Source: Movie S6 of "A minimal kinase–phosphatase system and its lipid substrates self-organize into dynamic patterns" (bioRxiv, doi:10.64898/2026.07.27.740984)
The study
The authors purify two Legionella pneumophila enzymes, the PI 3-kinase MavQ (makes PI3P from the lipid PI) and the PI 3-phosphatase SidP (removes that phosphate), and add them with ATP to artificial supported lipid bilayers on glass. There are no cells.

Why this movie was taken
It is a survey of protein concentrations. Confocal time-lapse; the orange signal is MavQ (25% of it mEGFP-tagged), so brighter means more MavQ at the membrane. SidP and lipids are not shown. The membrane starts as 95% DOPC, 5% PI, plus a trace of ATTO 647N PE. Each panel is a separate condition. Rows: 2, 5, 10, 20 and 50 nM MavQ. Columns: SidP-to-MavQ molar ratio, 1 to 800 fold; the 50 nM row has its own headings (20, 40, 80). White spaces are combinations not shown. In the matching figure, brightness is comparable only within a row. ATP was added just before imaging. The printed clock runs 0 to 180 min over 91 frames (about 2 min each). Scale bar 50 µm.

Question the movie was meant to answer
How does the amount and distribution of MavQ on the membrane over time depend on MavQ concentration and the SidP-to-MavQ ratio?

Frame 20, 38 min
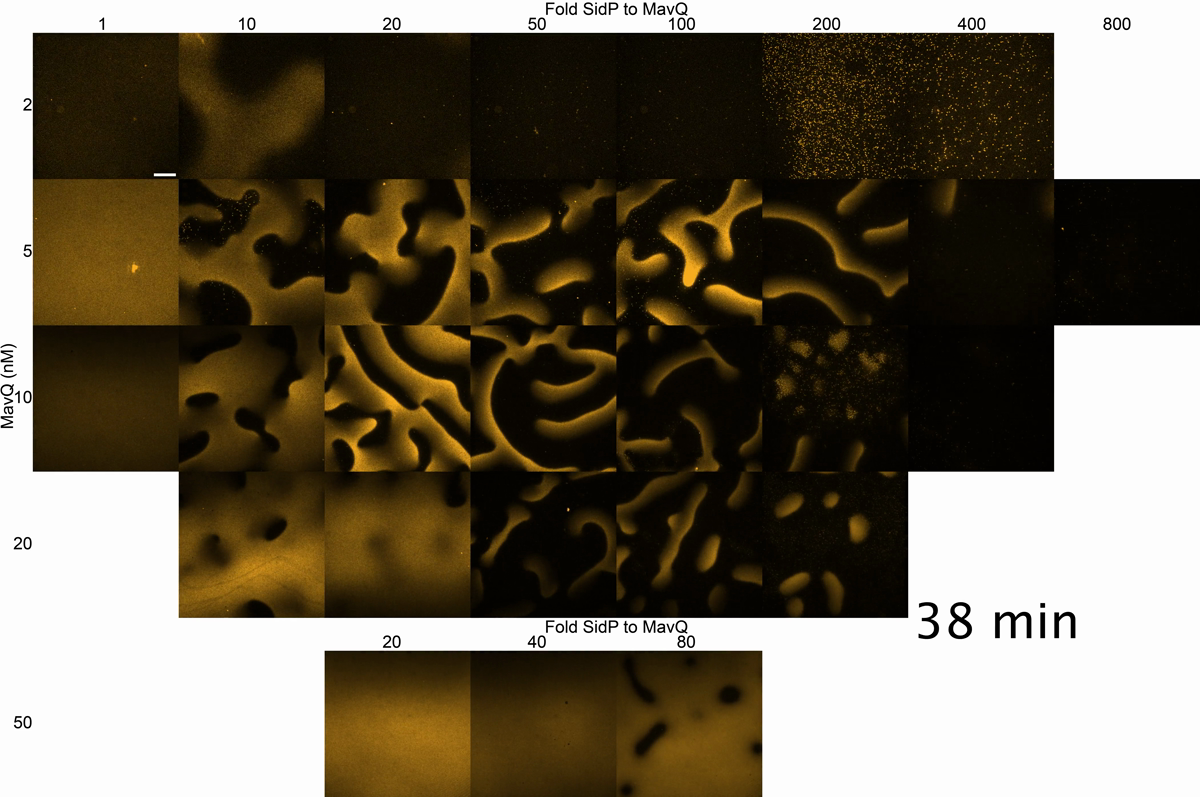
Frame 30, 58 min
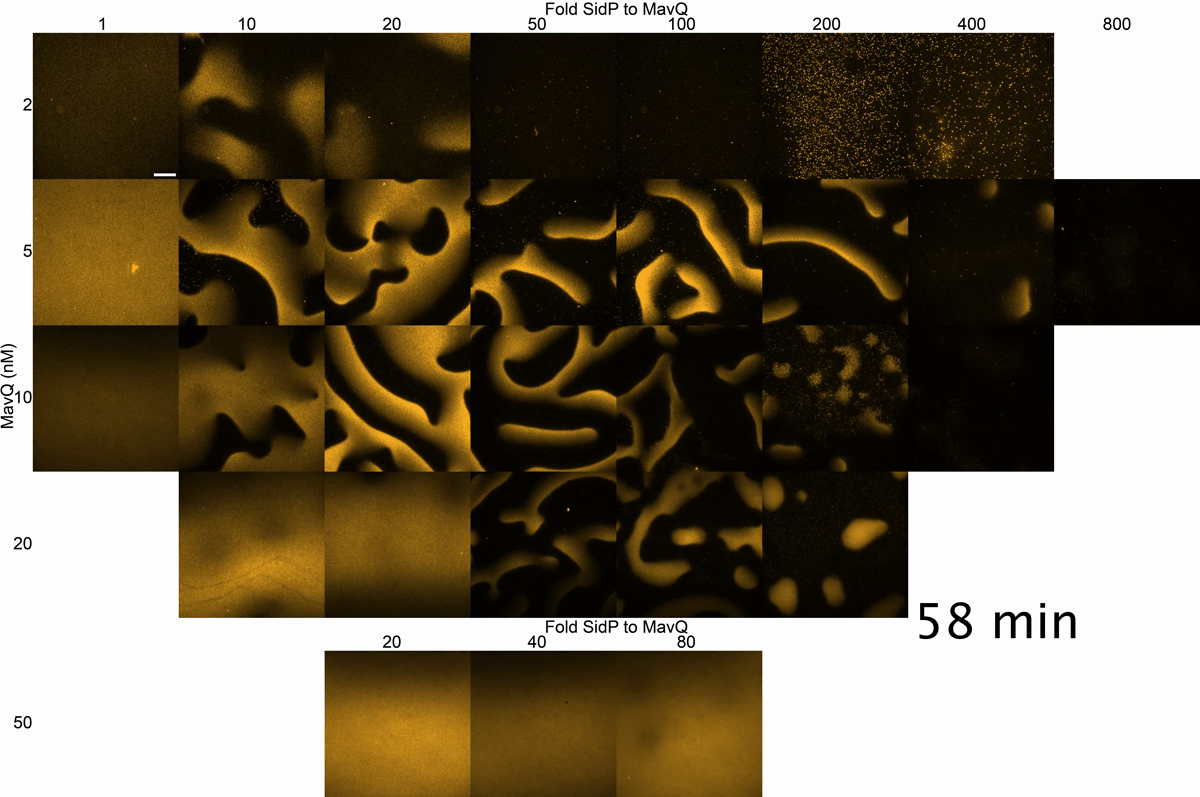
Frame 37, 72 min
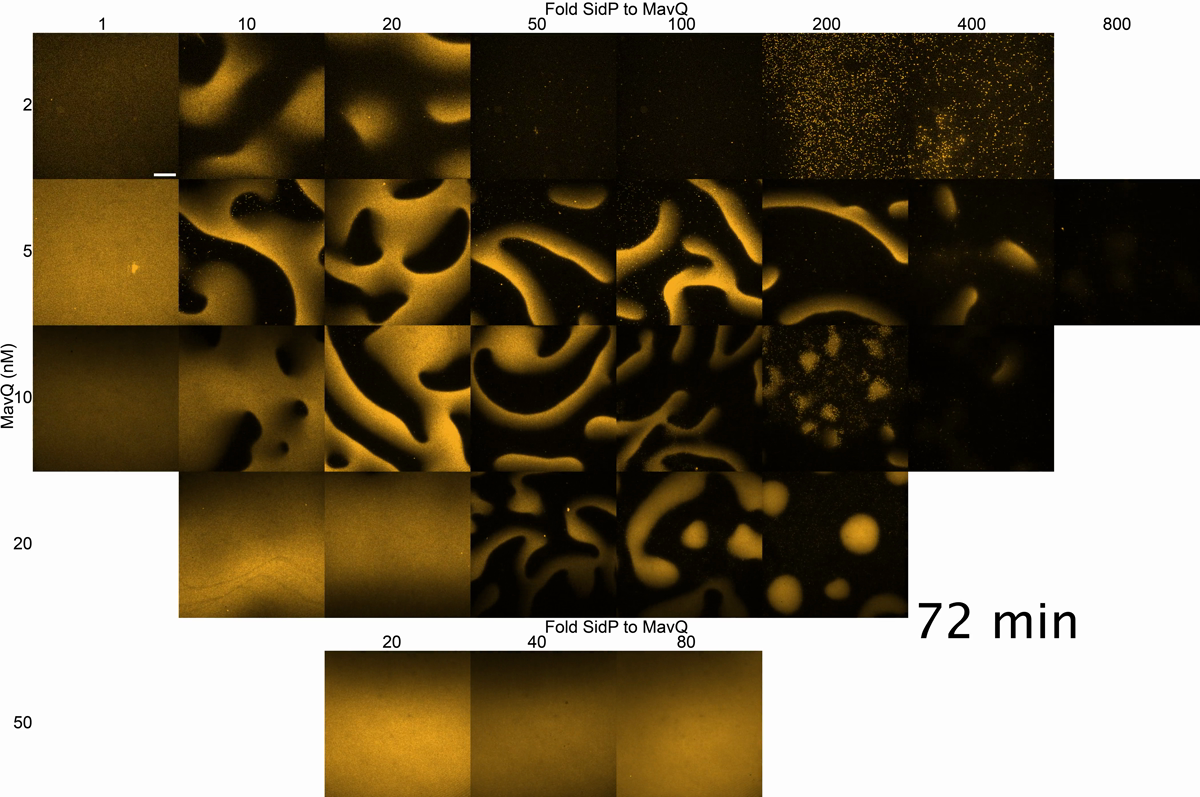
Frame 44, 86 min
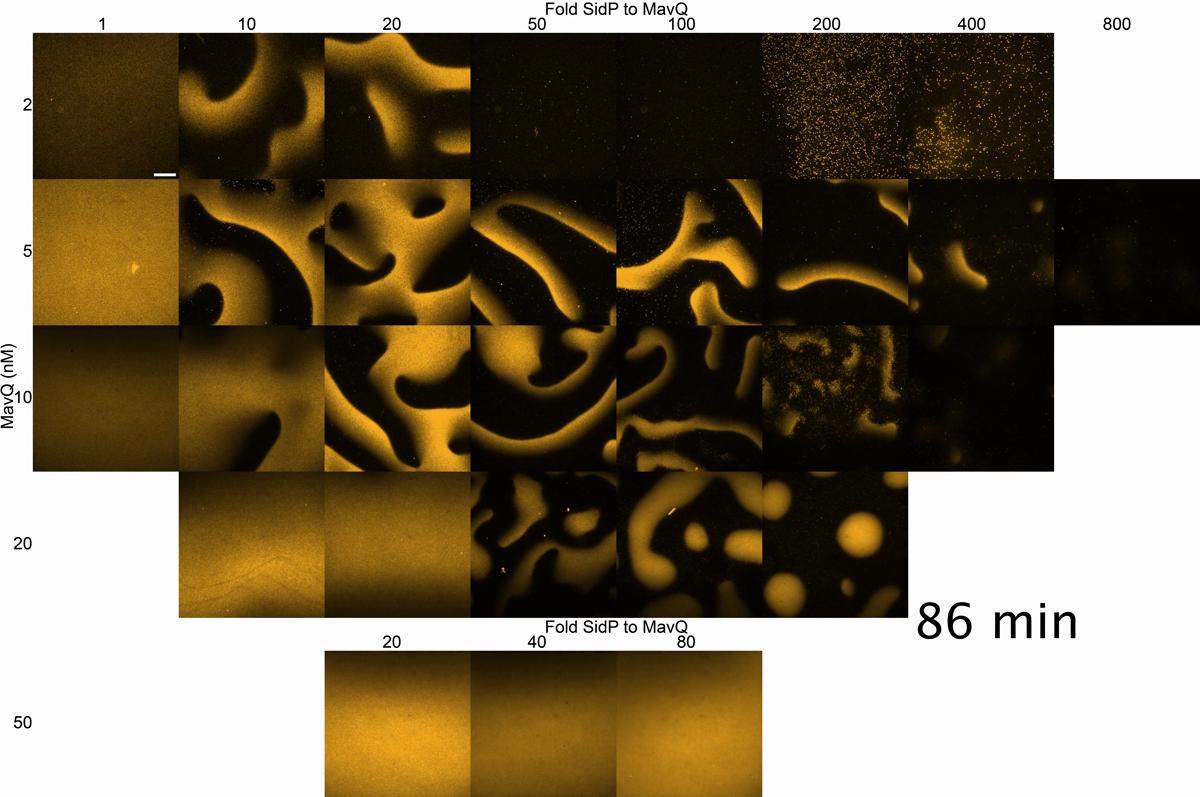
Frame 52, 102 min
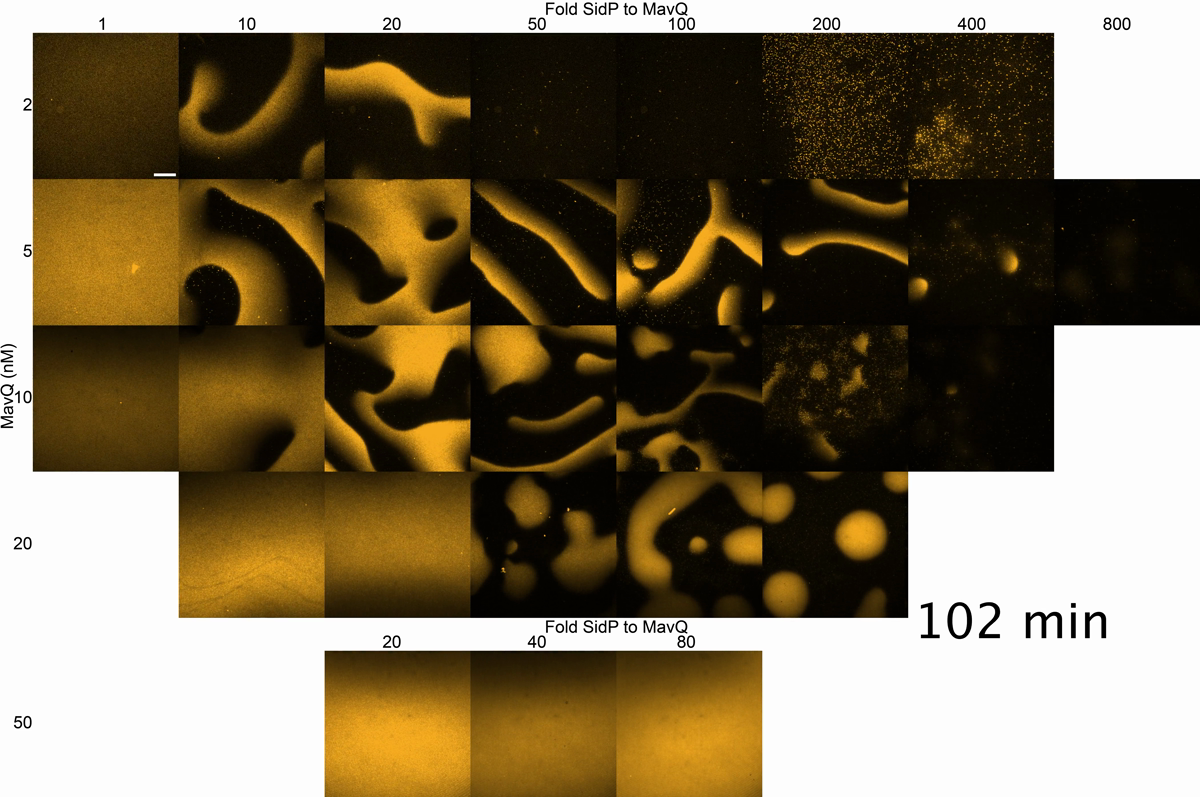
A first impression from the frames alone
More of the opposing phosphatase goes with denser MavQ on the membrane. Brightness is comparable within a row. At 10 nM, the nearly filled 10-fold membrane is clearly brighter than the even 1-fold one, and the 20-fold domains are brighter still. At 20 nM, the late 200-fold discs outshine the even 10- and 20-fold membranes. A simple brake should lower MavQ. Inference: SidP may help retain or recruit MavQ, may regenerate PI so the cycle keeps running, or cleared areas may free MavQ to load the remaining domains. The last cannot by itself explain the nearly filled 10 nM 10-fold membrane.

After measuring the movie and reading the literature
Phosphatase thins MavQ coverage, sometimes brightening remaining patches
Adding more of the enzyme that removes PI3P left less MavQ on the membrane in most panels, but at low MavQ doses the remaining patches were often brighter than the coat seen with little of that enzyme, and why is not tested by this movie.

What this movie cannot decide comes first. Each condition is one field, shading differs between panels, and SidP and lipids are unseen. Cause is therefore untested.

MavQ coats the bilayer by making and binding PI3P; SidP removes that phosphate and should act as a brake. The brake is what the totals show. At 60-90 min, field-mean MavQ was below 0.9 of the row's lowest-SidP panel in 20 of 25 panels and above 1.1 in only 2, both at 10 nM (10- and 20-fold).

Local brightness behaves differently. Domain peaks beat the low-SidP film in 11 of 21 panels: 11 of 15 at 2-10 nM but 0 of 6 at 20 and 50 nM. A stricter percentile gives 8 of 21, and by 150-180 min the count is 8 of 21. The reader's 10 nM example is real: 1.64- and 2.80-fold, in every frame and almost unclipped. It then falls to 0.32 at 400-fold. The 20 nM example is mostly not confirmed: the 200-fold discs equal the 10-fold film (1.01), and their late excess (1.07) is clipped.

Movie S3 agrees on both points: with 100-fold SidP the domains are brighter than the no-SidP film (190 versus 152 at 90 min), while the field holds less MavQ (68 versus 108).

Does clearing one area feed another? In 6 of 12 patterned panels domains brightened as they shrank; in 5 they grew and brightened together, including all three at 20 nM. Redistribution is thus only part of the story.

Does SidP recruit MavQ? The paper shows that dead SidP, or its MavQ-binding domain, raises MavQ binding severalfold, and infers tethering. The replicate heat map also has a small hump at 10 nM: 1.0, 1.1, 1.3, 1.1, 0.7, though the text says only that SidP lowers MavQ. Against this, the heat map shows no errors, comparable replicates vary severalfold, 5 and 50 nM fall, and the movie's order contradicts the replicate means at 20 and 50 nM. The dead-enzyme result does not establish what active SidP does at 10-20-fold.

The nearest known result is the source paper; MinE stabilising MinD is a precedent. What remains is narrow: at low MavQ, domains outshine the low-SidP film, whereas the authors' model lets SidP only remove MavQ and its peak density falls as SidP rises. Shading-corrected, unclipped replicates of active and dead SidP from 0 to 50-fold would settle it.

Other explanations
A. Chamber-to-chamber variation plus uneven shading: about 35% as the whole account of the 10- versus 1-fold film. For: at 10 nM replicates span about 1.2-4.6 without SidP and 0.9-2.9 with it (Fig. S2D by eye); the movie's order disagrees with replicate means at 20 nM (20-fold is 0.88 of 10-fold here, 2.2 vs 2.0 in S3B) and at 50 nM (80- above 40-fold here, 2.5 vs 3.6 in S3B). Against: the 10 nM bump persists, smaller, in the replicate mean.
B. Clipping: does not create the early 10 nM difference (0-1% clipped), but hides the late size and order (15% at 10 nM 20-fold, 10% at 20 nM 200-fold).
C. SidP tethering: mechanism shown with dead SidP and its domain, untested for active SidP.
D. SidP regenerates PI so MavQ keeps loading: untested, PI and PI3P not seen; about 10%.
E. Redistribution alone: against it, 10 nM 10-fold total is 1.21-1.31x, and 5 of 12 panels gain area and peak together.
F. Failed 1-fold bilayer: even film rising smoothly from 22 to 92, so unlikely (5%); mild focus offset not excluded.

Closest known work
Nearest: the source preprint itself (PMC13483921; PMC record opened but returned about an abstract; full text read as PDF). Same system, plots the 10 nM bump and reports non-catalytic enhancement. Left as new: only the domain-density counts for active SidP and their mismatch with the model.
PMC10691731, passages opened: MinE first stabilises, then removes MinD on a supported bilayer (reporting Vecchiarelli et al.). Same: antagonist with a dual role. Differs: ATPase, wash-off kinetics.
PMC5199130, passages opened: SidP binds MavQ and its C-terminal domain suppresses MavQ toxicity in yeast without catalysis. Same pair; no membrane density.
PMC3583237, passages opened: theory that kinase-phosphatase complexes can give bell-shaped responses. Not MavQ.
PMC9470164, search result only, not opened: PIP5K product feedback.

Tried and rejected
One flat-field per row: rejected, shading differs between panels. Matched-pixel ratios of 4-6: artefact. Monotonic rise with SidP: rejected, peaked at 10 nM, U-shaped at 20 nM. General rule across rows: rejected, 0 of 6 at 20-50 nM at 60-90 min. Pure redistribution: rejected as a general account, 6 of 12. Movie S7 as a test: ratio fixed. The first fixed-threshold version of the area test was cut off in output and replaced by a check.

